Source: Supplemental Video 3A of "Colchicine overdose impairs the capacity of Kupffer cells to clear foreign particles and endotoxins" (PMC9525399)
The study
The authors use two-photon microscopy of intact livers in living, anaesthetised mice to ask whether colchicine, a drug that prevents microtubule assembly, affects Kupffer cells, the resident macrophages of the liver, which sit on the blood side of the sinusoids (liver capillaries).

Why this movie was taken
It is the close-up, fast recording of a control mouse without colchicine; a companion movie shows a mouse 6 h after colchicine. Kupffer cells are red (fluorescent anti-F4/80 antibody injected intravenously before recording). Green-fluorescent carboxylate-modified nanospheres, 100 nm each, are given through a tail vein catheter while recording. Overlap of red and green appears yellow to white. The text for this movie does not say what the blue and cyan signals are. Single panel, 30 images per minute (about 2 s apart), clock printed from 0.0 to 10.3 min. Scale bar 20 µm.

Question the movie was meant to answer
What happens between Kupffer cells and nanospheres in the blood after injection, where on the cells, and over what time?

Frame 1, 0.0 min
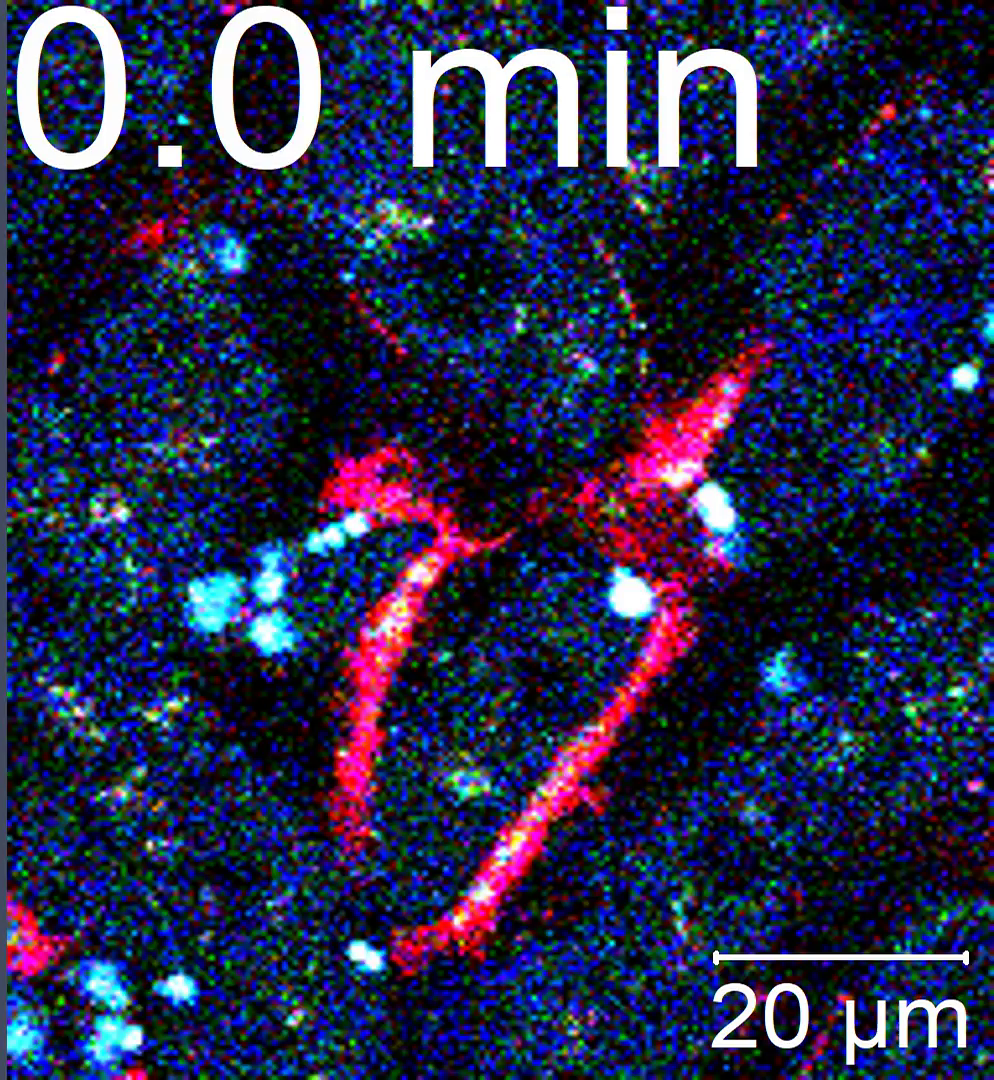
Kupffer cells sit inside the liver sinusoids, anchored to the thin, fenestrated endothelium and bathed by slow portal blood, and clear particles from it. Typically, scavenger and other receptors catch a particle on the cell surface; actin-driven membrane then engulfs it, and vesicles move along microtubules to lysosomes. The nanosphere injection will test this sequence in an untreated liver, giving the reference for what colchicine might disturb. The 100 nm spheres are below optical resolution, so single ones will be hard to see and bound clusters should show best.

At this moment the macrophages appear to be waiting. F4/80 marks a left cell about 30 µm long and a longer neighbour, 50–60 µm from upper to lower tip if it is one cell, both probably stretched along sinusoid walls. The neighbour's middle is broader, with F4/80 brighter around its edge than at its centre, as expected of a cell body labelled at its surface; a nucleus probably lies there. The left cell extends a fine process toward this region, a shape that enlarges the surface exposed to blood. The dark bands are probably sinusoid lumens, and the dim, grainy areas hepatocytes.

No wave of nanospheres is evident. Some signal already overlaps F4/80 along the cell bodies, perhaps autofluorescent lysosomal material, so only later gains can count as uptake. The bright, round, clustered droplets a few micrometres or less across are unidentified; vitamin A-containing lipid droplets of stellate cells are a plausible guess.

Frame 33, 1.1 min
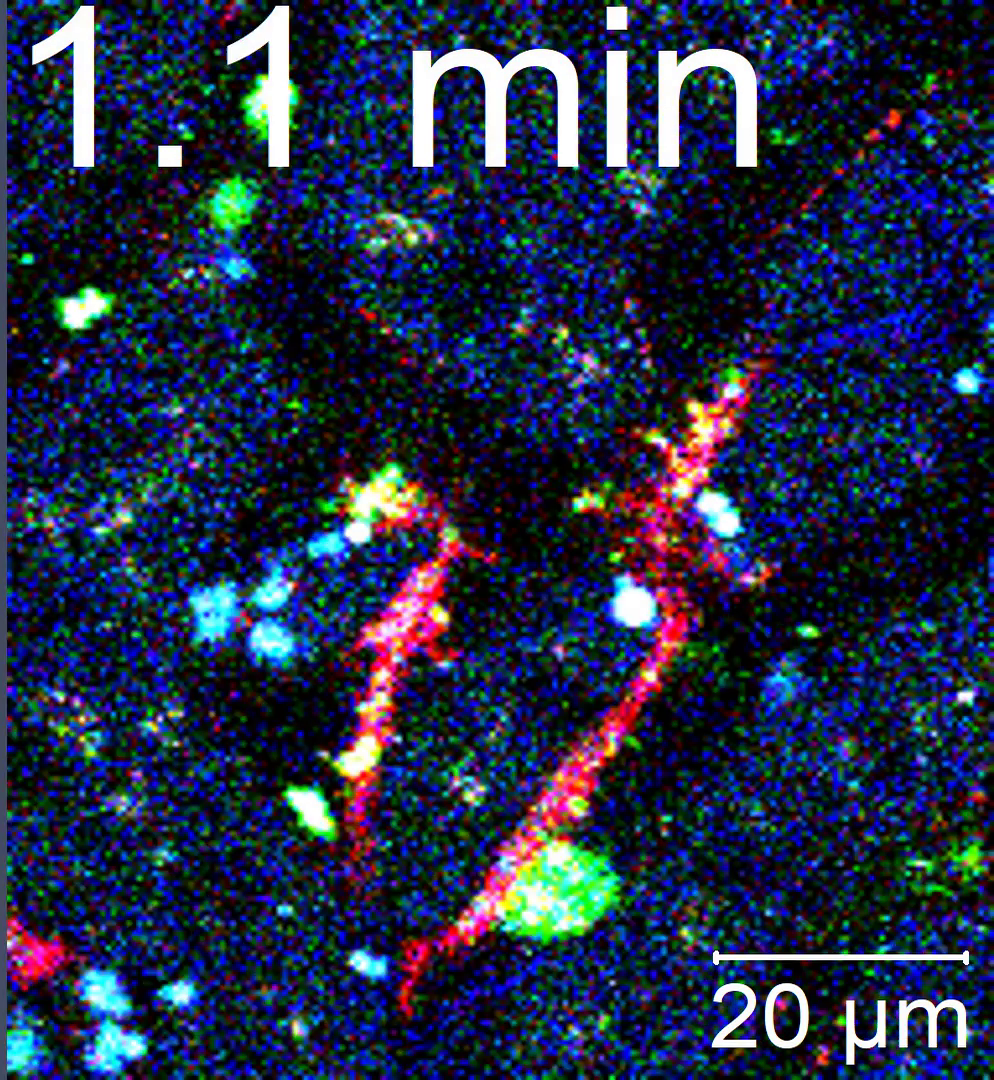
The nanospheres have arrived, and the Kupffer cells begin catching them within seconds. Sparse specks appear by 0.5 min, and by 0.6–0.7 min nanosphere signal overlaps F4/80 on the rounded end of the left cell. An aggregate about 4 µm across also stops beside that cell's lower shaft at 0.6 min and is still there at 1.1 min, while a small deposit lodges on the neighbour's lower shaft from 0.7 min. By 1.1 min about a third of the left cell's F4/80 area, and a fifth of its neighbour's, carries nanosphere signal. It is too spotty to be a uniform wash of label. Such sudden stopping fits receptor binding from flowing blood; Kupffer cells arrest yeast equally abruptly (PMC6783440). Engulfment may be starting, but overlap alone cannot separate surface from interior.

The macrophages also move. The left cell's fine process reaches the neighbour at about 0.3 min, before any particles arrive, and is short again by 0.7 min, so this probing needs no particle. Short side projections then appear on its shaft. The narrowing of the neighbour's broad region by 1.1 min coincides with dimming droplets, so a focus shift probably explains it.

Between 1.0 and 1.1 min the neighbour's lower deposit jumps from about 4 to 9 µm across. Growth in so few seconds means more material arrived from the blood; a larger aggregate is likeliest, a particle-carrying leukocyte possible.

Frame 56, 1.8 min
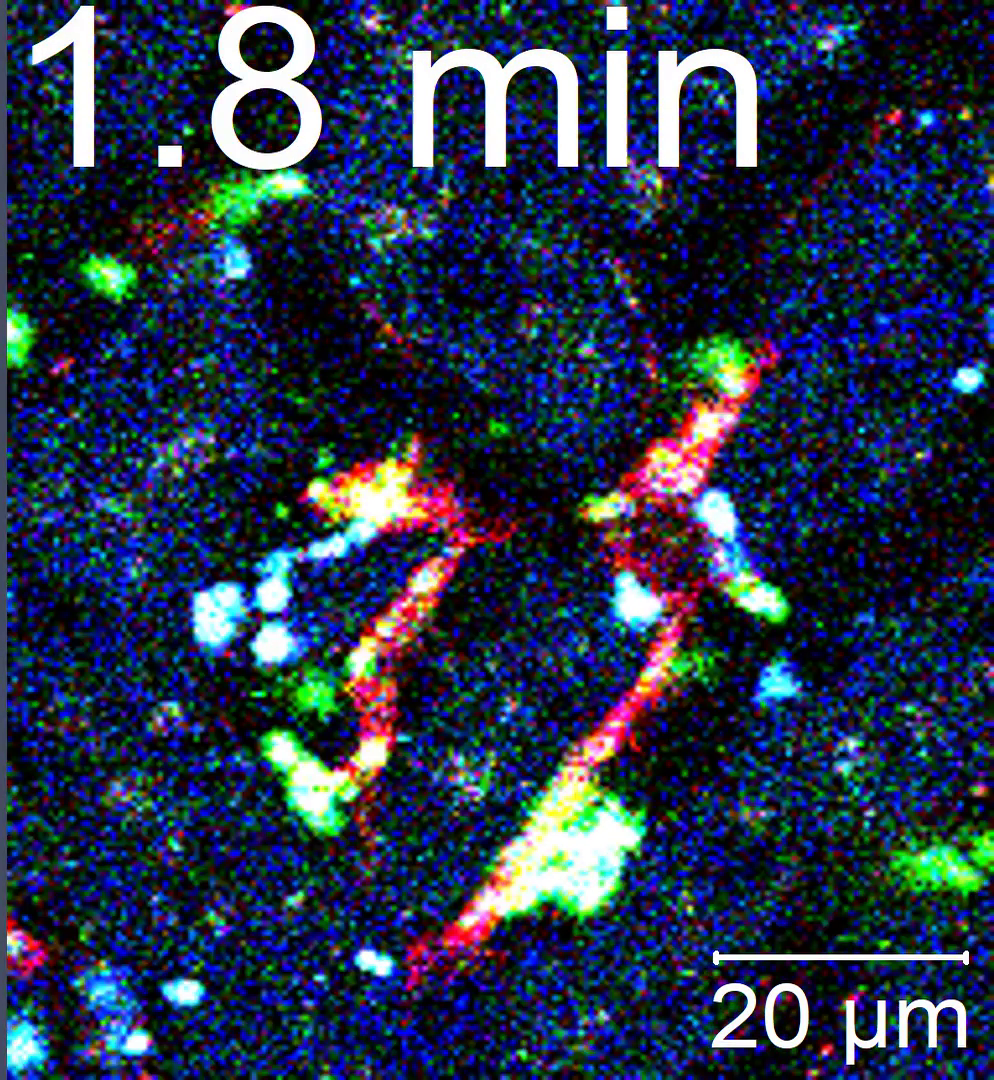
The Kupffer cells are now holding and accumulating nanospheres. Along both cells nanosphere overlap with F4/80 becomes denser, reaching nearly half of each cell's labelled area by 1.7 min, and most strongly at the left cell's rounded end and the neighbour's lower shaft. The large body there brightens, becomes lobed and stays put for 40 s, so it is attached rather than drifting past. A mass of aggregated spheres fits best, perhaps with platelets; a loaded leukocyte remains possible.

Capture proceeds by addition. Between two images at 1.5–1.6 min a second aggregate joins the one waiting beside the left cell's lower shaft, making a branched body that now touches the shaft, which bends toward it. The tail below fades. Particles already held seem to offer a site where others stick. Higher up, F4/80 membrane forms a small loop at 1.5–1.6 min, replaced within seconds by a bright spot, perhaps an actin-driven cup closing. New deposits also collect at the neighbour's upper tip and at the end of its side branch, and the thread between the two cells is visible again from 1.6 min. Contact sites therefore cluster at ends and projections, probably those most exposed to flow; engulfment is plausible but unproven.

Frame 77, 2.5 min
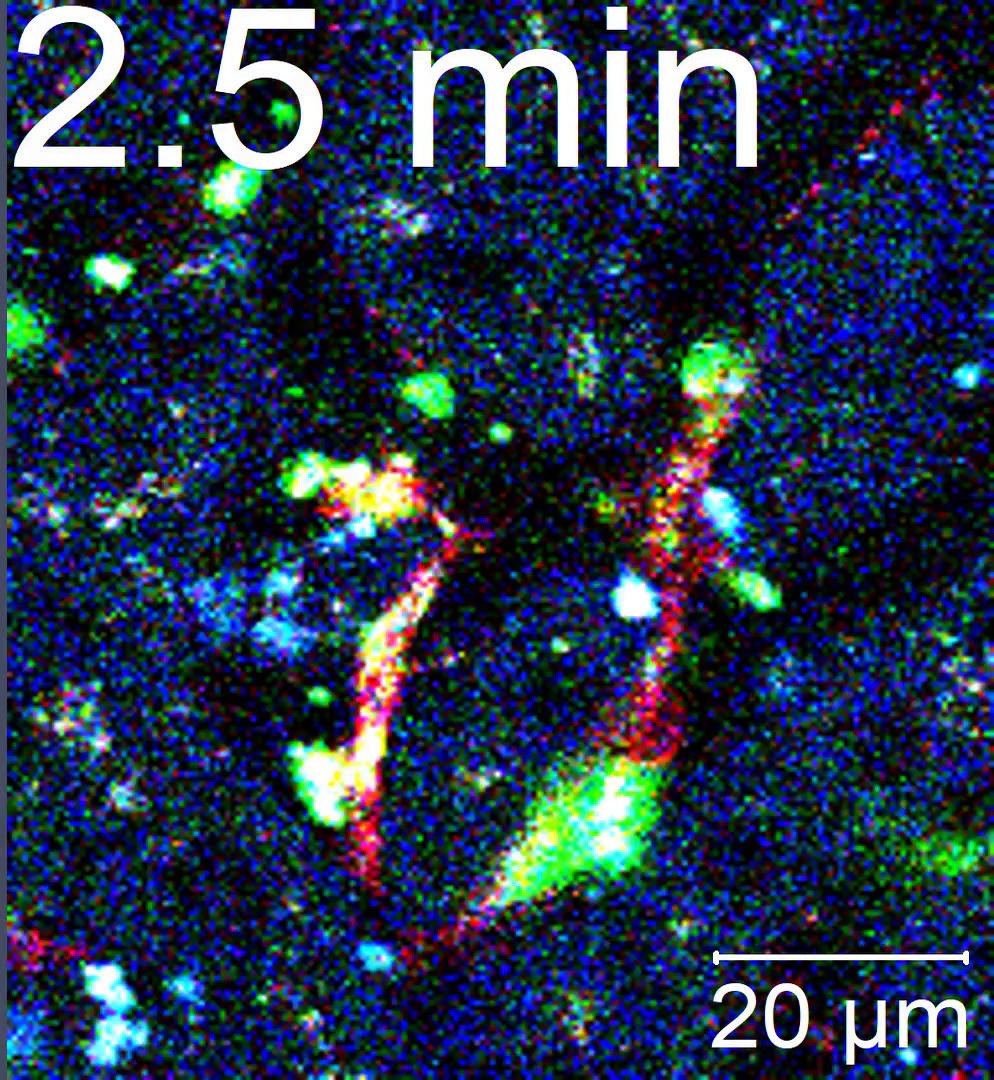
The Kupffer cells keep their catch while looser aggregates slide over them and leave, which separates firm binding from brief contact. From 1.9 to 2.1 min one body about 7 µm across creeps around the left cell's rounded end, from its flank to just beyond it, at 0.5–2.3 µm/s. Blood cells in rat sinusoids travel near 390 µm/s (PMC1550823), so the aggregate was held back, perhaps rolling on weak bonds. At 2.1 min another reaches the droplets; within 2 s the first seems to enlarge, probably because the two meet, and within 2 s more both are gone. Flow therefore appears to run from the droplets past the rounded end. Another body touches the neighbour's upper tip at 2.0 min, after which that tip bears a thicker nanosphere deposit.

The rounded end then shows a brighter lobe that persists, perhaps material retained from the contact. The departing bodies also carry signal in the F4/80 channel, so overlap in the brightest deposits cannot by itself prove macrophage membrane. The bodies on the left cell's lower shaft and the neighbour stay attached, consistent with adhesion strong enough to resist flow.

Near 2.4 min the neighbour shows a faint rounded F4/80 outline above its large body, possibly a membrane ruffle or loop.

Between 2.4 and 2.5 min the droplets dim together, the left cell's tail reappears and the neighbour's lower end fades, indicating a focus shift. The tail fading I linked to active capture may therefore also have been focus.

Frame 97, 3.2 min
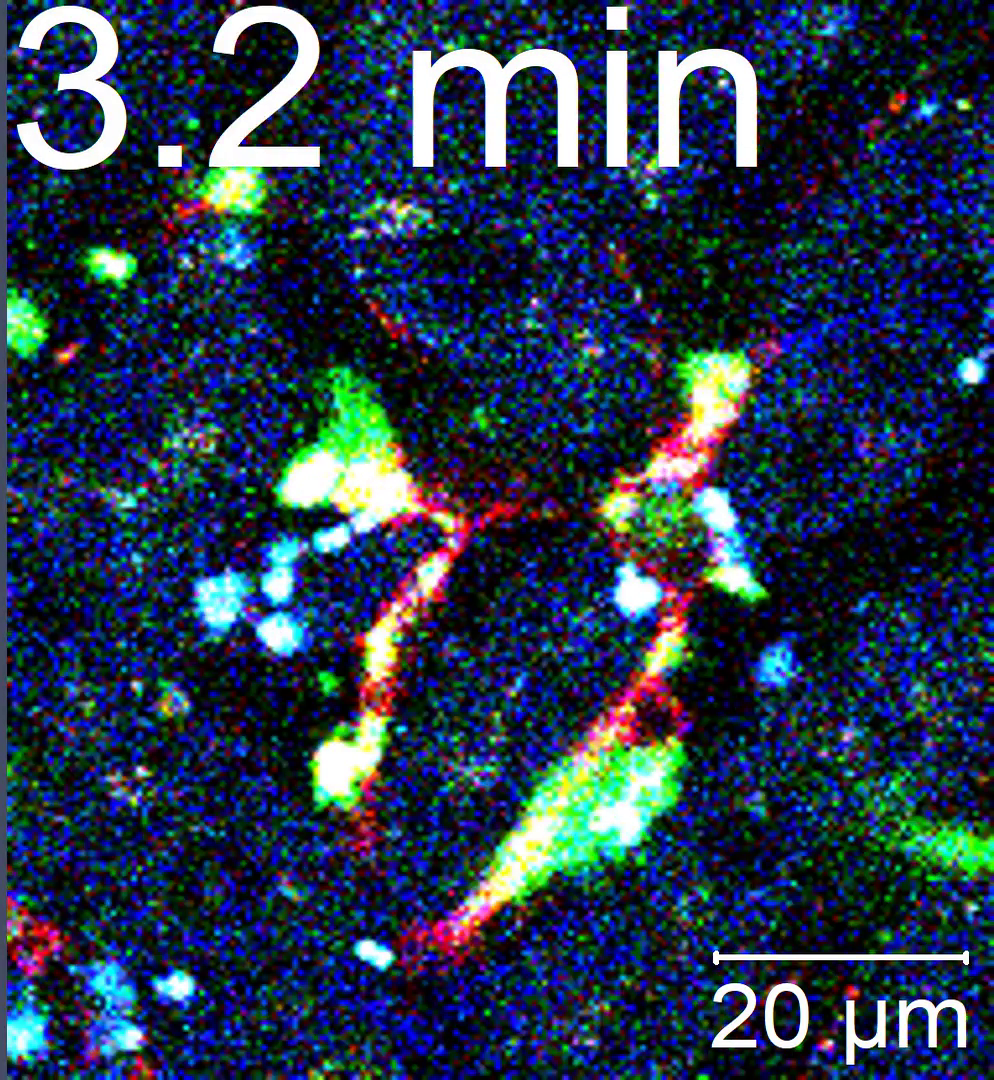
The Kupffer cells keep collecting cargo, and nanosphere signal now reaches the middle of the neighbour. The F4/80-rimmed ring about 7 µm wide in its upper shaft is not new: it is the broad cell-body region outlined since the start. What changes is its dim centre, where nanosphere signal roughly doubles between 2.8 and 3.2 min. That could be material entering the cell body, or particles spread over its upper surface; the droplets dim near 2.9 min and recover, so a focus shift contributes to some of the change.

The left cell's fine process again spans nearly all the gap to its neighbour by 3.2 min as a thin F4/80 thread. Actin-driven extension is possible, but the changing focus could also bring an existing process into view.

A nanosphere-bright tongue with little F4/80 settles on that cell's rounded end by 2.6 min and broadens from 3.1 min. A very bright body lies beside it at 3.0 min, is absent seconds later, and another appears there at 3.2 min, so contacts at this spot are brief. The body on the lower shaft becomes rounder and more compact, as engulfment might make it, though the particles could simply be packing together outside.

Above the neighbour's large body, the patch I called a possible ruffle now has a dark centre and a complete F4/80 rim 4–5 µm across. A membrane loop, large vacuole or open phagocytic cup all fit.

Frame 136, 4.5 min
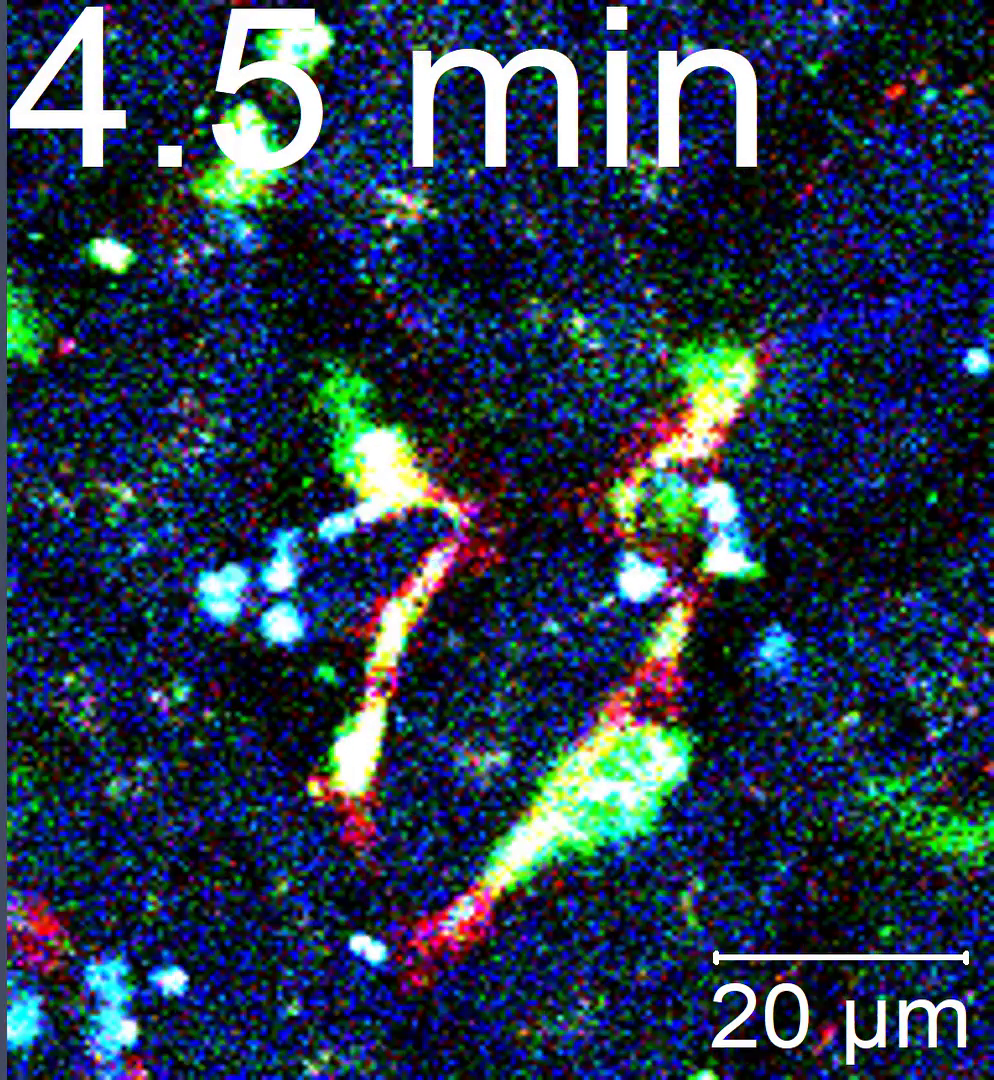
The Kupffer cells hold the catch they already have and seem to draw some of it closer, while loose contacts are lost. The very bright body beside the left cell's rounded end is gone within seconds, so it was never firmly bound. At 4.1 min another lies by the lower shaft and, one image later, a similar one sits beyond the rounded end, probably the same aggregate swept past. The dense nanosphere deposit within that end persists, with a fainter tongue of nanospheres still projecting beyond the F4/80-rich membrane.

The left cell's lower cargo, a side bulge at 3.2 min, lies in line with the shaft by 4.3–4.5 min, elongated and as wide as the F4/80 outline. That fits engulfment, or cargo pulled along the surface by actin. Focus drifts from about 3.7 to 4.2 min and then returns, so only changes outlasting it count.

At that shifted depth a third F4/80 cell, farther up the tissue, shows a nanosphere-loaded body and a thin tail, so capture is not peculiar to the first two. The thread between the main cells is also clearest at that depth and fainter at 4.5 min, so it lies slightly out of plane and need not have withdrawn. The neighbour's ring persists, its nanosphere-speckled interior varying partly with focus, and its smaller loop still has an F4/80 outline, though narrower. Its large attached body remains, arguing for stable adhesion or uptake.

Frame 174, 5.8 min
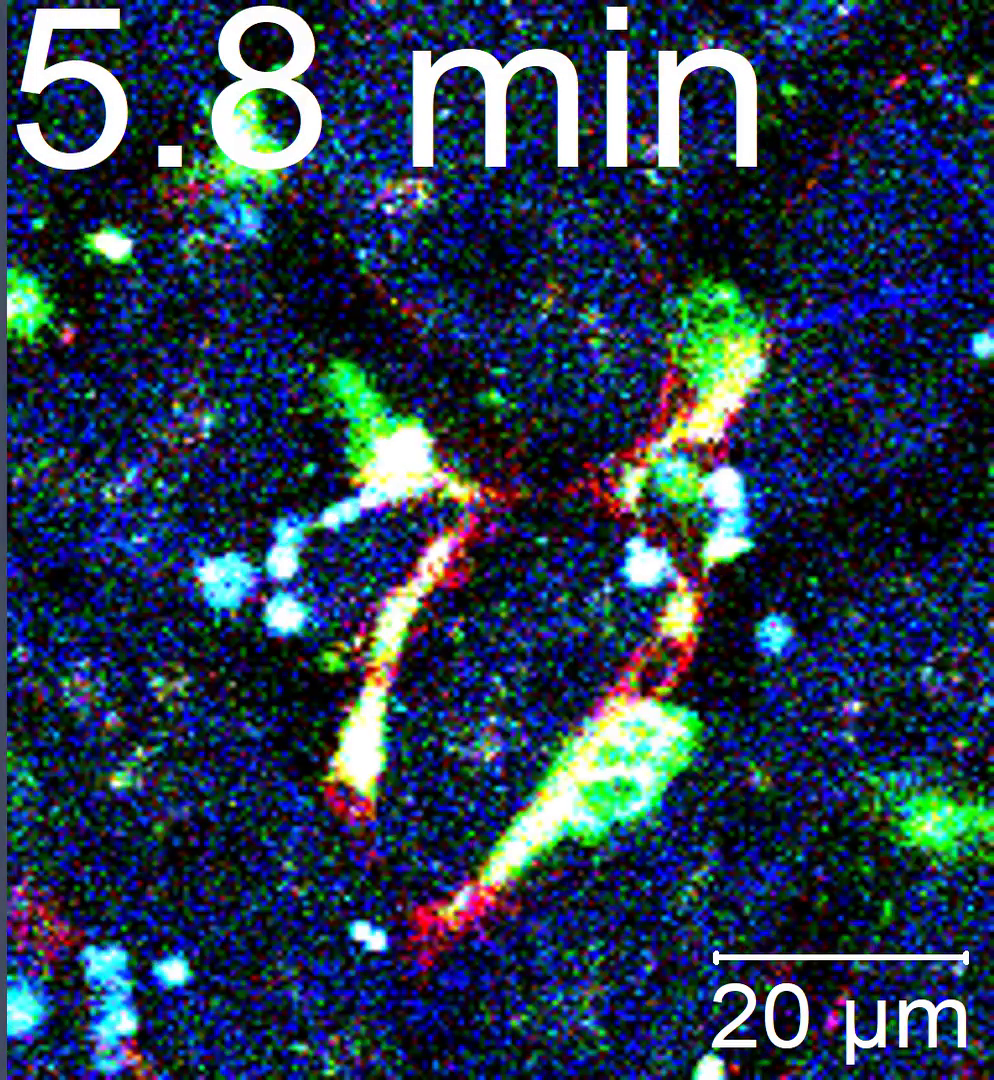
The Kupffer cells keep what they hold, and a loose nanosphere cap at the neighbour's upper tip shows how provisional some contacts are. The cap, poor in F4/80, already domes over the tip at 4.6 min. A very bright body joins it at about 4.9 min, stays roughly 8 s and leaves by 5.0 min; another visits at 5.2 min. The cap is no brighter at 5.6–5.8 min than before these visits, so they left no measurable gain. It is probably still largely outside the membrane, held by weak bonds or by particles sticking to one another.

The neighbour's large body now shows a dim pocket about 4 µm wide, ringed by nanosphere signal. This argues against a solid aggregate and favours a cell or macrophage bulge with particles around a vacuole or nucleus. The left cell's lower cargo stays in line with the shaft, consistent with retention or uptake.

The membranes stay restless: the left cell shows a faint rounded F4/80 fold at the base of its thread between about 4.6 and 5.1 min. The thread itself is visible at 4.7 and 5.8 min but faint between, probably because of small focus shifts. The neighbour's small loop stays open and lengthens along the shaft, which fits a vacuole or fold better than a cup that closes quickly.

